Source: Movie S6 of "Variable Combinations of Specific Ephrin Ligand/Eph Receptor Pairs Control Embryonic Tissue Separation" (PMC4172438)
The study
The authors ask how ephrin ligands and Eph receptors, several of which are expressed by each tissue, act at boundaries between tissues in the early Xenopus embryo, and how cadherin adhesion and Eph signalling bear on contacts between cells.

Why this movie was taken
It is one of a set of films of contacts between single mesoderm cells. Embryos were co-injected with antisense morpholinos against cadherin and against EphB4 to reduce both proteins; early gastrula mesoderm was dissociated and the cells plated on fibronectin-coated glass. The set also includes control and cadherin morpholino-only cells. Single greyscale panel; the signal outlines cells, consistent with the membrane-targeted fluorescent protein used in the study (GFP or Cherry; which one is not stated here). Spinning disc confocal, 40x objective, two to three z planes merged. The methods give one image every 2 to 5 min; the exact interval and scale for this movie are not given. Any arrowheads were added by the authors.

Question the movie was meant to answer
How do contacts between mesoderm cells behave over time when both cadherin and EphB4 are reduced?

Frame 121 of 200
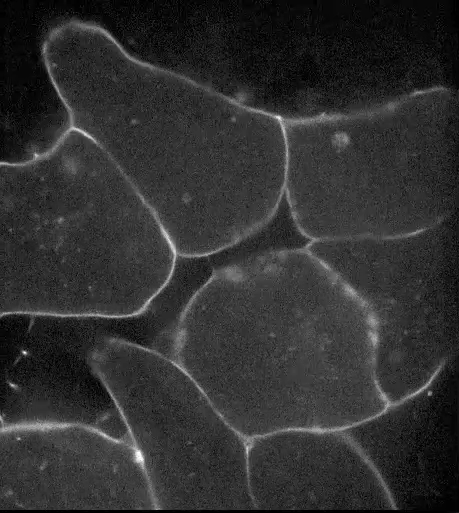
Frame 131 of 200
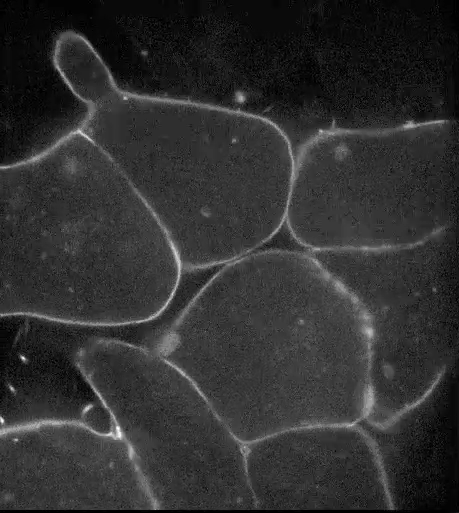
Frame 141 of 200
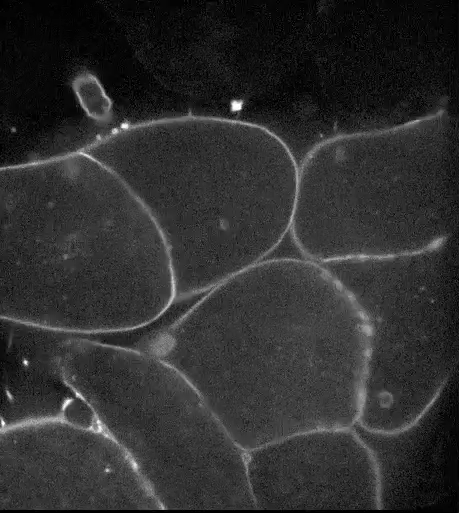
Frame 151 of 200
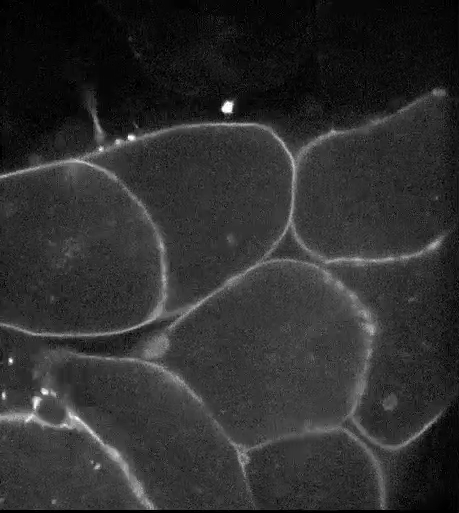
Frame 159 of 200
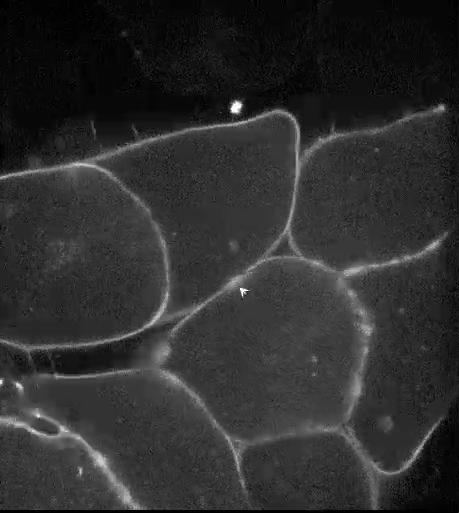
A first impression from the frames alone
The second marked contact seals as the rounded cell recoils, not as it advances. Seen: the rounded cell and upper daughter touch briefly (79-84). The gap reopens and widens while the rounded cell pushes its front outward (86-110). It closes in the same steps in which the front narrows, pinches and is lost (121-141), and the sealed line then persists to 200. Inference: front protrusion and underside contact may compete for one cell's shape, so release of front traction could swing the body onto the daughter. The contact would then begin passively, and only its later persistence would bear on adhesion or lost repulsion. This is an alternative to a direct effect of EphB4 loss on contact initiation.

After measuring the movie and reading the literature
A recoiling cell falls back onto its neighbour
In one event in one film of frog mesoderm cells low in two contact proteins, a cell stretched away from a neighbour and opened a gap; as it drew back, its body met the neighbour again and the two stayed together to the end of the film.

The authors filmed mesoderm cells low in cadherin and EphB4 to show that contacts, once made, do not break. Their second marked contact lies between a rounded cell and the upper daughter of a division below it. How did it begin? No causal test is possible here: nothing was cut or inhibited and no traction measured.

The file has about 37 real time points, each held for five frames. At 65-85 the daughter rose to touch the nearly still underside of the rounded cell. That cell then lengthened up and left; its underside moved off by about 26 px and the gap grew from 800 to 3715 px2 by 105. It then drew back. The underside returned from -46 to -2 px by 145, the front lobe shrank and pinched off, and the contact line closed from nothing at 130 to 95% at 155, holding to 200. Underside and front area moved together (r=0.97, no clear lag, one cell).

So this contact did re-form during a recoil, but it is one event. Of four closings in the film, the other three went with outward advance of a cell, including the first touch between these same two cells while the upper one was lengthening. None of three closings in the cadherin-only film looked like a recoil, by eye; my automatic tracking failed there.

Two more measurements weigh against the first reading. The body turned at 105-110, before the front visibly narrowed, so release of front traction cannot be said to come first. And the field drifts: by 110-135 one marker pair gives 12 px, another particle 5 px. Corrected, the rounded cell moves 17 to 24 px and the daughter 0 to 6 px towards it. The rounded cell is the main mover; the daughter's share is unresolved.

The plain explanation is one cell stretching and shortening, carrying its trailing side off and back onto a neighbour. Passive start, and any part for EphB4 or cadherin, are untested. Contact at another height is also not excluded.

The paper marks the contact and its persistence. Nothing I read or viewed says how it started; Figure 5F shows another field, 5H allows some detachments in this condition, and Figure S5 shows bulk reaggregation restored. The nearest paper opened describes frog gastrula cells lengthening and retracting their rear, losing contact behind; only the fallback onto the cell behind is additional. The finding is a modest caution: a lasting contact bears on persistence, not on how contacts start.

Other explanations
(1) Stage drift plus shared recoil of the cluster (about 10% as main cause): drift +1 to +12 px by marker; left cell's underside, right cell's top and right-hand interface also move down at 115-155. Against: gap closing is relative and cannot come from drift.
(2) Spreading of the daughter after division (about 10%): D made the first touch and may move up to 6 px at 110-135; it could help zipping. Against: R moves about three times further or more.
(3) Pushing by the left cell (about 5%): upper R-left interface shifts towards R until about 120. Against: the middle of that interface is nearly flat after 115.
(4) Contact at another height (about 5%): few merged z planes, R's underside hazy at 101-120 and the gap brighter than open background. Not excluded; the stack is unavailable.
(5) Front traction release swings the body (first reader's inference): a sub-case of the best explanation. Order of events does not favour it; traction unmeasured.

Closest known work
Nearest: PMC5589415 (opened, passages): Xenopus gastrula endoderm cells lengthen, retract their trailing edge, reduce contact with the cell behind, and sometimes enter space left by a retracting cell. Same coupling of shape cycle to contact; differs in tissue, in explants, and in not describing a body falling back onto the cell behind after losing its front. What is left as new is that one fallback event only.
PMC5988567 (opened, passages): neural crest cells narrow a contact while protruding away from it, under tension; like the reopening half (85-105), no re-contact after front loss in the passages read.
PMC4172438 (source, opened): same contact and its persistence, not its start.
PMC5537356 (opened, passages): detachments per cell per hour in the same kind of assay.
PMC7567069 (opened, passages): gastrula mesendoderm lamellipodia retract after touching; other sequence.
PMC4552721 (not opened, abstract only): protrusions repolarise and cells separate.

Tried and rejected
Cell-mask areas for D (gap lumped in) and the right cell (mask failed) were not used. A vesicle drift marker was lost and two-peak kymograph edges were wrong at several points, replaced by mask edges. Automatic edges for the R-right contact and for S5 were unstable and not used. My earlier statement that D moves 6 px towards R held for one drift marker only; the second gives 0, so it is now a range. All movement by R in the raw frame was rejected after drift was found. Front release before body return was rejected as unproven.

